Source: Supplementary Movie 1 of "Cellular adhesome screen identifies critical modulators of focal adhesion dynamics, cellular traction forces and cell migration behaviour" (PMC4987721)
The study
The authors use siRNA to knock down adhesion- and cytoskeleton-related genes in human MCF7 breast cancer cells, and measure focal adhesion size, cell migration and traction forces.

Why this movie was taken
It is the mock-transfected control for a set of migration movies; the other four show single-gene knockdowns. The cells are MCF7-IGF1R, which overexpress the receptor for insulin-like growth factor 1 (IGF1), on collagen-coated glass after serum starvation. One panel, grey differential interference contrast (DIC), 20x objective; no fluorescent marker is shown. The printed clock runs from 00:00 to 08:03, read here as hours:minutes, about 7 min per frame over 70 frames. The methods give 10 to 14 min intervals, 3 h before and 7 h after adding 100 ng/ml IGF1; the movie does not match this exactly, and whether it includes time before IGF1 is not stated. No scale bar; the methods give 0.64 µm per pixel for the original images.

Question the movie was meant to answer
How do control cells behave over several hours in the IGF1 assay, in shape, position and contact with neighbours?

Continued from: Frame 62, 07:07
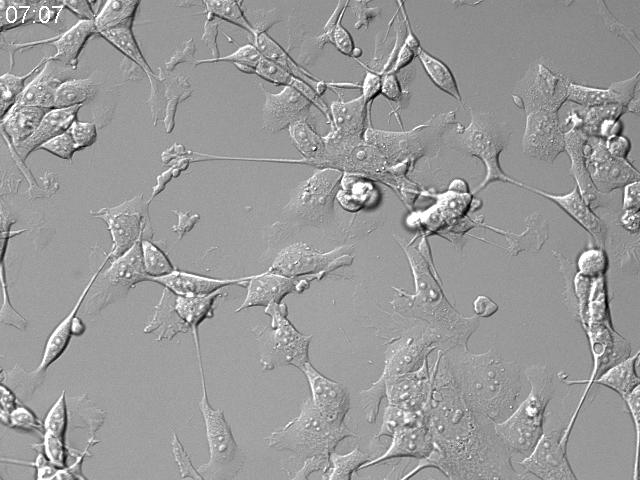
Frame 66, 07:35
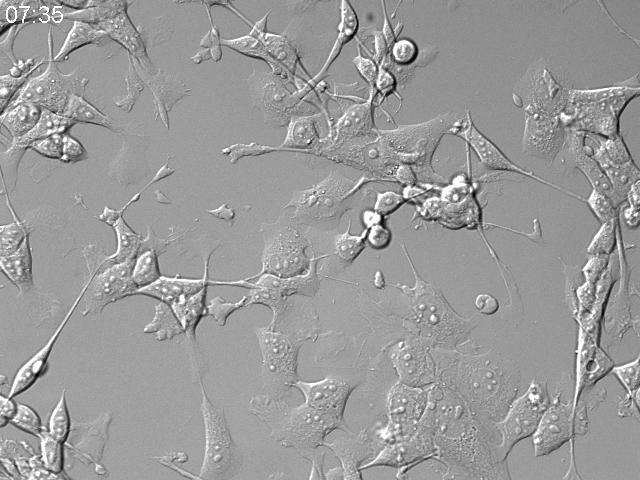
Tension keeps breaking links in the centre, while mitosis accounts for another rounded cell. In the right-hand cluster, the sphere splits into two bodies between 07:14 and 07:21. One flattens by 07:28 and the other by 07:35, so division explains that rounding better than lost grip, and re-adhesion is fast.

The freed upright cell touches the central sheet by 07:14 and loses its lower link to the refractile mass by 07:21. It swings into line with its right-hand strand, then narrows until only a blebbed point of contact remains, so meeting lamellae did not make a stable junction. By 07:35 a new straight strand joins the mass to the cell's tip, restoring a lower link after at least 7 minutes without one. The mass releases its downward strand by 07:28, leaving a fragment. The formerly arched spindle becomes a sphere between 07:21 and 07:28, through mitotic entry or failed grip.

On the left, the horizontal strand breaks from the chain by 07:28 and shortens into a club, so that link was brief. The lobed central cell is drawn off the sheet between two small flattening cells; its fate remains unclear.

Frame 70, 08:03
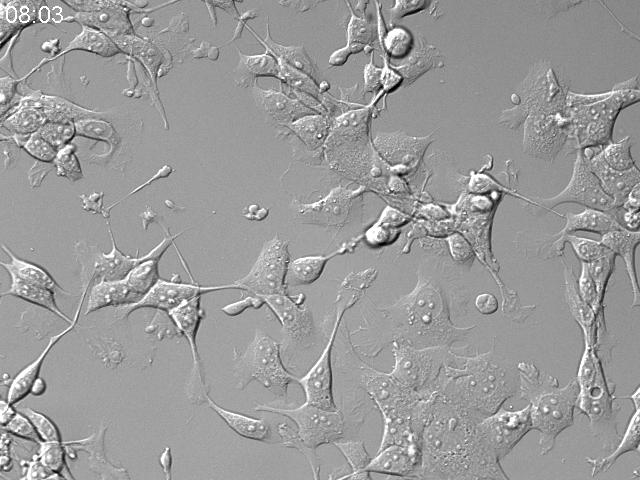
The network ends the movie still turning over, with contraction gathering cells at some nodes while others re-spread. The upright cell loses its blebbed contact with the central sheet by 07:42, then moves down onto the refractile mass by 07:56, probably drawn along the strand that re-formed between them. The mass meanwhile lowers into several nucleated cells, one fanning over collagen, which argues further against wholesale death. The sheet retracts its long left arm by 07:49.

Below, a cell lengthens a process over about 14 minutes and by 08:03 meets a thin, spread patch, probably an anucleate fragment. The advancing lower-left cell shortens and turns aside. The lobed central body becomes one compact mass, its fate unresolved, and the formerly arched sphere stays undivided.

These controls therefore show repeated protrusion, link breakage and division rather than shared directional migration; IGF1's contribution cannot be separated here.

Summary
MCF7 cells balance integrin grip, actin-driven protrusion, actomyosin tension and junctional cohesion; tension redistributes cells as links fail and form. Spread islands with thin lamellae at 00:00 contracted within about an hour into spindles joined by taut strands. The change was half complete at the open left side by about 00:28, in the middle by 00:49 and on the right around 01:03. From about 01:17, strands broke, recoiled and reattached, probably under myosin tension, while other cells fanned lamellae onto open collagen. Several bodies rounded by 02:20; at least one re-elongated undivided, keeping its nucleoli, but others divided. One division at the left edge was already ending at 00:00–00:07. About seven more completed between 03:09 and 07:21, and several pairs of daughters re-spread within roughly 15–35 minutes, often one before the other. From about 04:47 to 07:35, contraction gathered cells into nodes and clusters while new bridges formed, often briefly. By 08:03, polygonal sheets had returned in places, beside tethered spindles and compact clusters. The initial spread state was therefore only partly regained. The signals, myosin activity and adhesion changes behind this are inferred, because none was labelled.

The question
The movie answers partly. Shape is clear: control cells pass from flat islands (00:00) to stretched, branched networks (02:41, 04:26), then to a mixture of re-spread sheets and spindles (06:04, 08:03). Contacts turn over repeatedly; some long links last an hour or more before they snap, others only minutes, while close-bordered groups re-form locally. Position changes mostly through recoil, towing and local protrusion. At least two lower-left cells advanced behind lamellae on lengthening tethers, one from about 06:18 to 07:07 before turning aside and one from about 06:46 onward; I saw no shared direction. These few cells give no population migration speed, and focal adhesions and forces are invisible. Without a marked IGF1 addition or a no-IGF1 control, the early contraction cannot be assigned to IGF1, handling or medium change. Some spread cells also pull into spindles in the first hour or two of the HIPK3, PPP1R12B and RAC2 knockdown movies, which carry the same clock, so a stimulus shared at the start is plausible. The TPM1 knockdown field stays in compact islands. With one field each, differences in strength between movies may reflect density as well as gene loss.

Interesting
1. Cells divide amid network breakage, several still near or tied to neighbours, and their daughters re-attach quickly. Adherent cells are known to dismantle matrix adhesions before mitosis (PMC6122981), so a rounded cell here need not have failed to grip. Adhesion machinery probably stays competent while interphase cells lose grip. The divisions are well supported, but this interpretation is moderate. Paxillin and histone reporters with traction imaging would test it; counts without IGF1 would show whether it promotes division.

2. Cells shed cytoplasmic fragments that contract, bleb or temporarily flatten (01:59–03:09). Some probably keep working actomyosin and adhesions without a nucleus, so they could confuse automated tracking or force maps. Confidence is moderate, since thin threads may be missed. Nuclear and membrane dyes would confirm separation; blebbistatin would test contractility.

3. The large granular cell stays broadly spread throughout while neighbours narrow. Greater adhesion area, lower contractility, weaker receptor signalling or an enlarged, perhaps senescent or polyploid state could explain it. Persistence is clear; the cause is a guess. Staining for DNA content, senescence-associated β-galactosidase, phospho-myosin, IGF1R and paxillin across many such cells would distinguish these.

